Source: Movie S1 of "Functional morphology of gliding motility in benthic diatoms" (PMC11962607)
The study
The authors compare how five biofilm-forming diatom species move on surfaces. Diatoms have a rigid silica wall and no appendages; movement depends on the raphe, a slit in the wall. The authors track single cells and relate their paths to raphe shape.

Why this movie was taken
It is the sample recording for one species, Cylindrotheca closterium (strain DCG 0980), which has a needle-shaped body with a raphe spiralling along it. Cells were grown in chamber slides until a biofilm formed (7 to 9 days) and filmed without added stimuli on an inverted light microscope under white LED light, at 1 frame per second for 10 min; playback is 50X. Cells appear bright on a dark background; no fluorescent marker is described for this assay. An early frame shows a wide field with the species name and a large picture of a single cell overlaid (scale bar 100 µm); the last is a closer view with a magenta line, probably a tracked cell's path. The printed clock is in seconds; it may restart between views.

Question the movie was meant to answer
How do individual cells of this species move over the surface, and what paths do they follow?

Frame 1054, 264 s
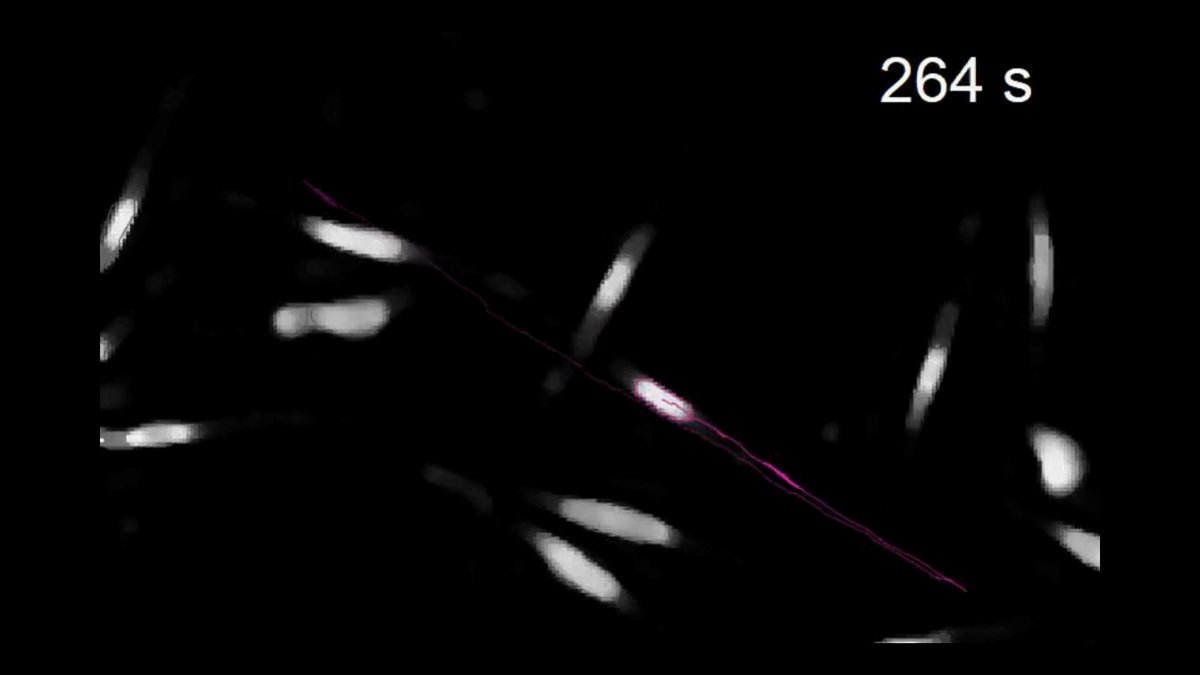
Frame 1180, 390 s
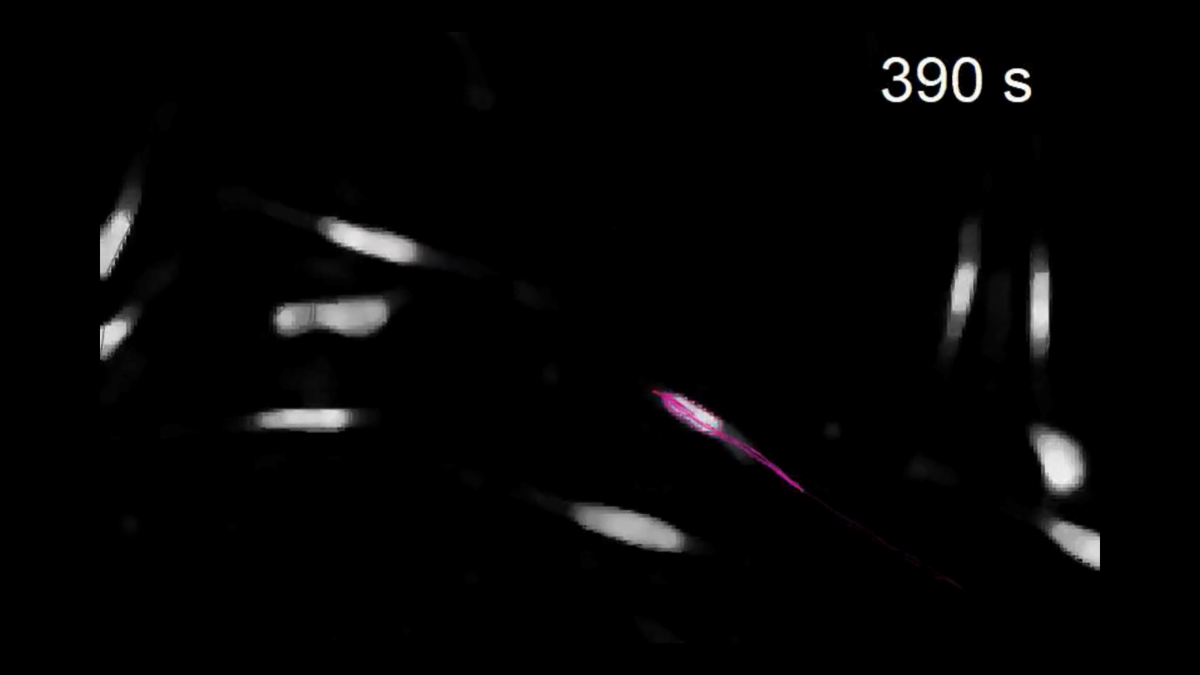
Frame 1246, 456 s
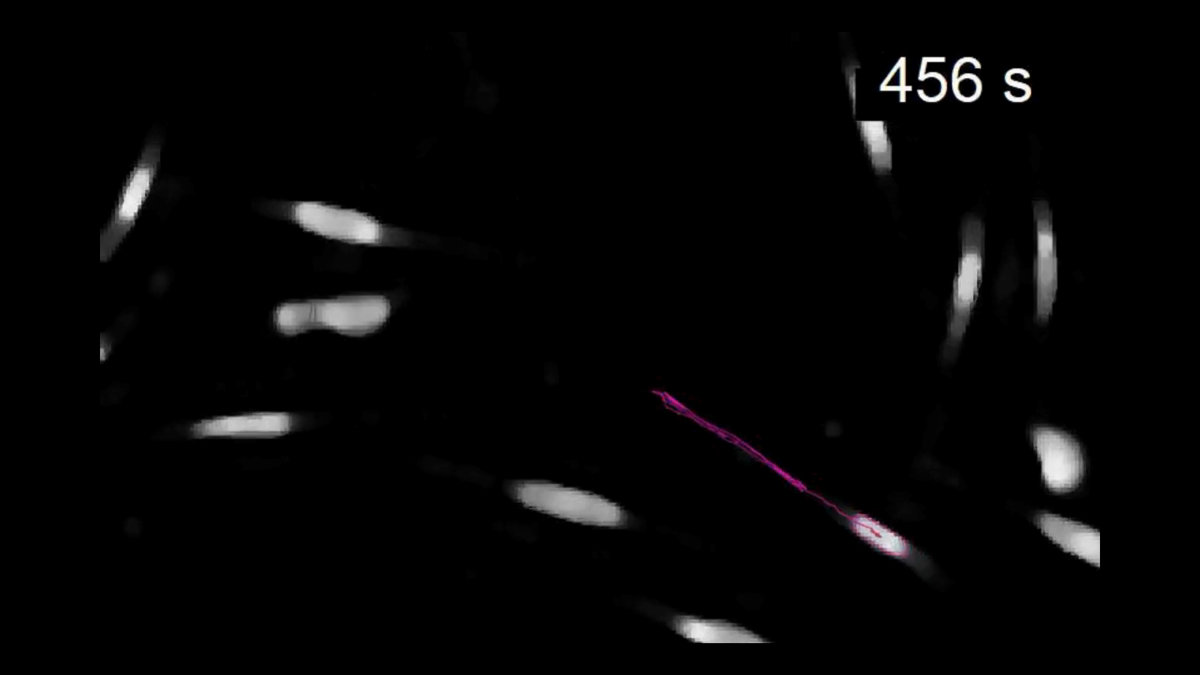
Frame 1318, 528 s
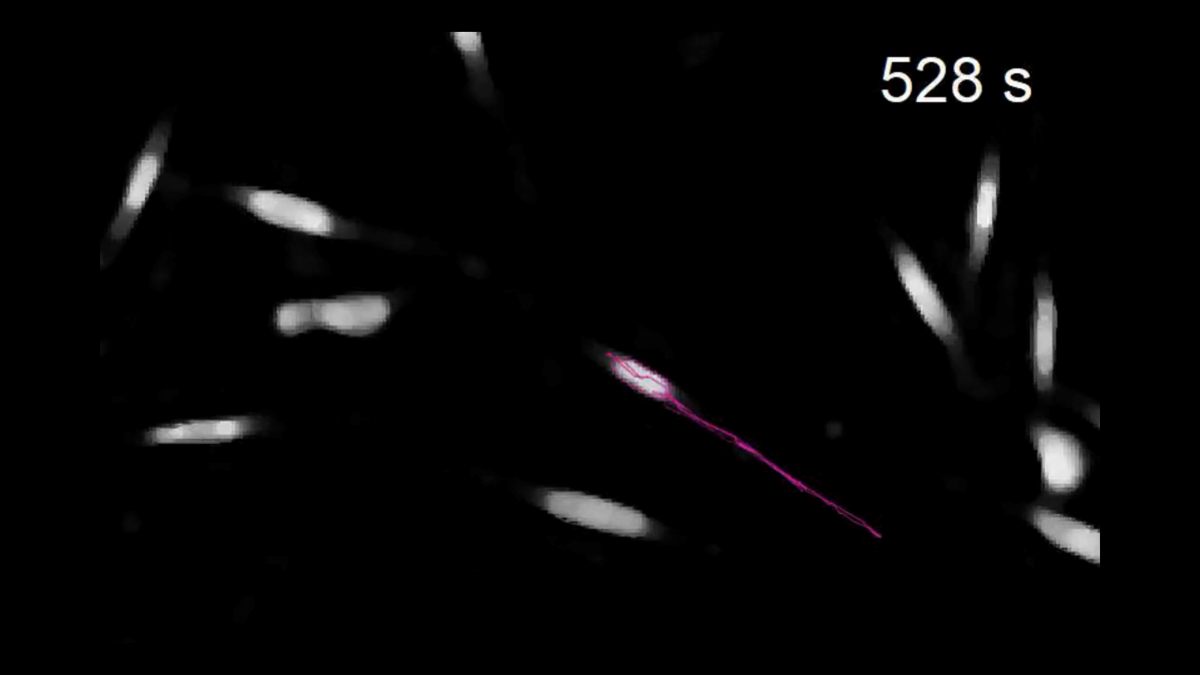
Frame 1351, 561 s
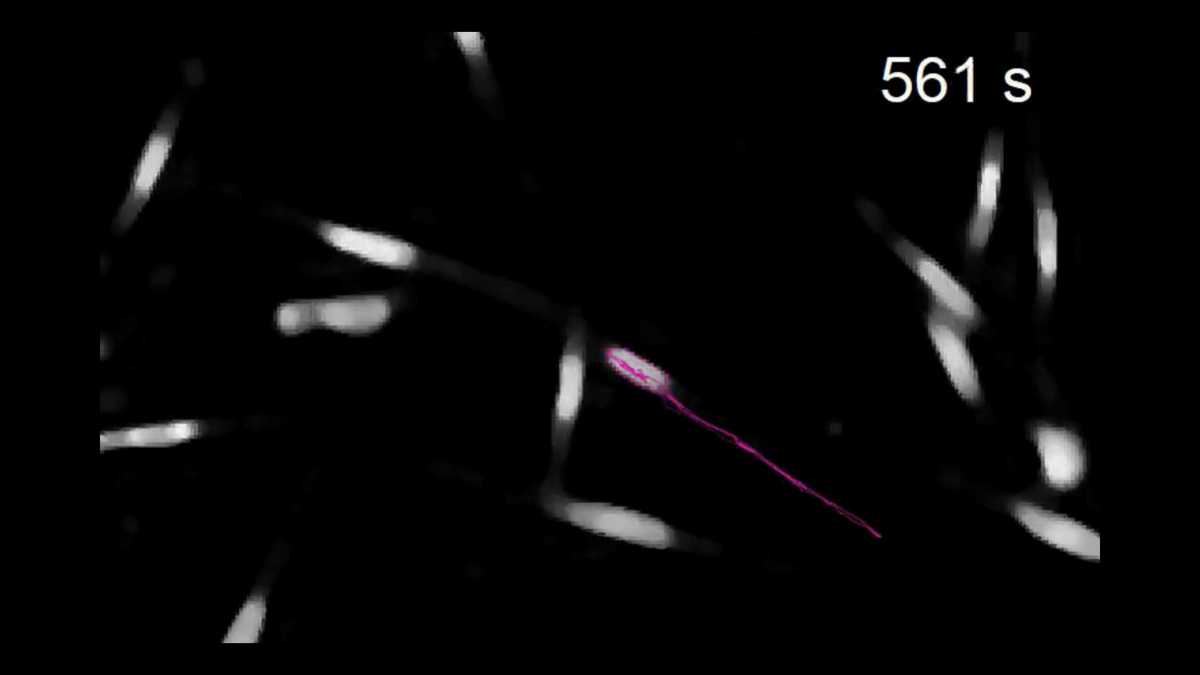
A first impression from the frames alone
Three rear turning points cluster at nearly the same place, possibly where two nearly invisible tips meet. Seen: the tracked cell ends its backward legs near 261, 369 and 522 s at body positions within roughly 10 µm of one another (eye estimate). Its forward turning points (120, 306 and 456 s) are spread over several tens of µm. The broad neighbour's thin tip is faintly visible reaching toward this spot around 348-390 s. At 561 s a faint strand appears to link that neighbour to the tracked cell. Established: most of a C. closterium cell's length is thin rostra, dim in this contrast, so the bright body understates its reach. Inference: the notes called these reversals contact-free, but the rear tip may repeatedly touch the neighbour's tip, so tip contact or a persistent mucilage deposit could bias where the cell turns. Reversals would then not be purely internal. Three turns is a small sample.

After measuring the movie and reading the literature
Clustered diatom turning points fit chance
One shuttling needle-shaped diatom turned back three times about where its thin tip should reach a neighbour's thin tip, but other cells in the film turn in clusters as tight with no cell near their tip, so touch is not shown to be the cause.

The test that would settle this, a resolved rear tip or the same cell without its neighbour, cannot be run on this film, and the population test that can be run found no excess contact at reversals.

Cylindrotheca closterium is a bright spindle with two long, almost invisible rostra, so two cells may touch while their visible bodies are far apart. The first reader noticed one shuttling cell that turned back three times at nearly one place, facing a neighbour.

The geometry is real for this one cell. Its three rear turns lie at 85, 82 and 70 µm along the path; its three forward turns span 40 µm. Averaged frames show the neighbour's rostrum ending about 36-38 µm from its centre. Centre gaps at the rear turns are 70, 63 and 71 µm. If the tracked cell's unresolved rear rostrum is about 35 µm, the tips meet within a few µm all three times; at 30 µm the distances are 4-9 µm. Contact is thus possible but inferred. The strand at 561 s is the neighbour's own rostrum with a third cell crossing.

Cause is untested. Three turns per end cannot tell a tight end from a loose one (p=0.28), and shifting the neighbour's track in time gives as steady a gap 12% of the time. In other cells, 14 of 20 three-turn windows are as tight in µm, and in 6 of those 14 no detected cell lies within 10 µm of the lead tip at any turn (35 µm rostra). Excluding the target, lead tips are near another cell at 27 of 163 reversals against 27.4 expected, or 34 of 161 against 31.7 with longer rostra. One rostrum length was assumed for all cells, so a modest effect could be missed.

Several measurements point the other way. Relative to path length, the target's cluster is tighter than most. The only two windows of 22 with all three lead tips within 5 µm of a cell are both tight. Tip-to-tip contact is slightly, not significantly, above expectation (12 against 8.5, p=0.13). The third turn shifted back 12-15 µm after the neighbour retreated about 21 µm. A fixed deposit fits less well, because the cell first glided through that stretch without pausing.

The source paper reports frequent reversals and plots a similar shuttling Cylindrotheca cell (SI Fig. 6), without contact analysis in what I read. Collision-induced reversal, including three hits on one neighbour, is published for a Nitzschia (PMC10547550). The likeliest account is ordinary reversal near a neighbour.

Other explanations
1. Contact with the neighbour's tip triggers these 3 turns (about 28%). For: estimated tip gap near zero; when the neighbour had backed off about 21 µm between 369 and 522 s the third turn moved 12-15 µm the same way; the gap (SD 4.1) varies less than the position (SD 8.0); the neighbour itself turned near 360 s. Against: 12% of shifts do as well; the cell stayed in reach for most of 540-570 s without turning at once; at 360-369 s estimated tips overlap by 4-7 µm with about 7 µm lateral offset, more like passing than a stop; no population excess.
2. Fixed deposit or landmark (about 4%). Against: the cell glided outward through 60-90 µm at 66-78 s without pause, and the third turn lies 12-15 µm from the others. Mucilage cannot be seen here, so it is untested directly.
3. Other crossing cells (about 3%). One lies just ahead at 243-267 s, one at 543-567 s; none at 348-384 s.
4. Tracker, drift or overlay artefact: not the cause. The dumbbell body stays put in the frames viewed, and two trackers and both views agree.

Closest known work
PMC10547550 (opened, passages) is nearest: in the non-photosynthetic Nitzschia N. sing1 broadside collisions frequently cause reversal, one cell hits the same near-stationary neighbour three times, and immobilisation at a wall leads to reversal, beside free-running reversals. Same: repeated turns against one neighbour. Different: another species, visible contact, tested with pipettes and walls. What would be new is only contact between near-invisible rostra in C. closterium, which is not demonstrated here.
PMC11962607 (source, opened): frequent reversals in this species; no contact analysis found.
PMC8217010 (opened, passages): C. closterium mating types attract and pair in parallel; no contact reversal in the passages read.
PMC13056149, PMC11420354, PMC6517400: abstract openings only.

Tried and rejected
Trackers that jumped to neighbours and a first population script that crashed. A first contact test that missed merged bodies and did not flag the known turns at 363 and 528 s; an improved version gave no output; the working ones are checks.
A contact-rate test (target excluded) gave reversal within 12 s in 3.5% of 254 lead-contact frames and 8.1% otherwise (35 µm; ratio interval 0.11-1.06). I do not lean on it: frames are correlated, slow cells are left out, 20 µm half-length gives an interval up to 2.6, and the trailing-tip control also drops (0.08-0.97 at 20 µm), so the metric may be biased downward near other cells.
Seminavis and Halamphora were not used as controls.

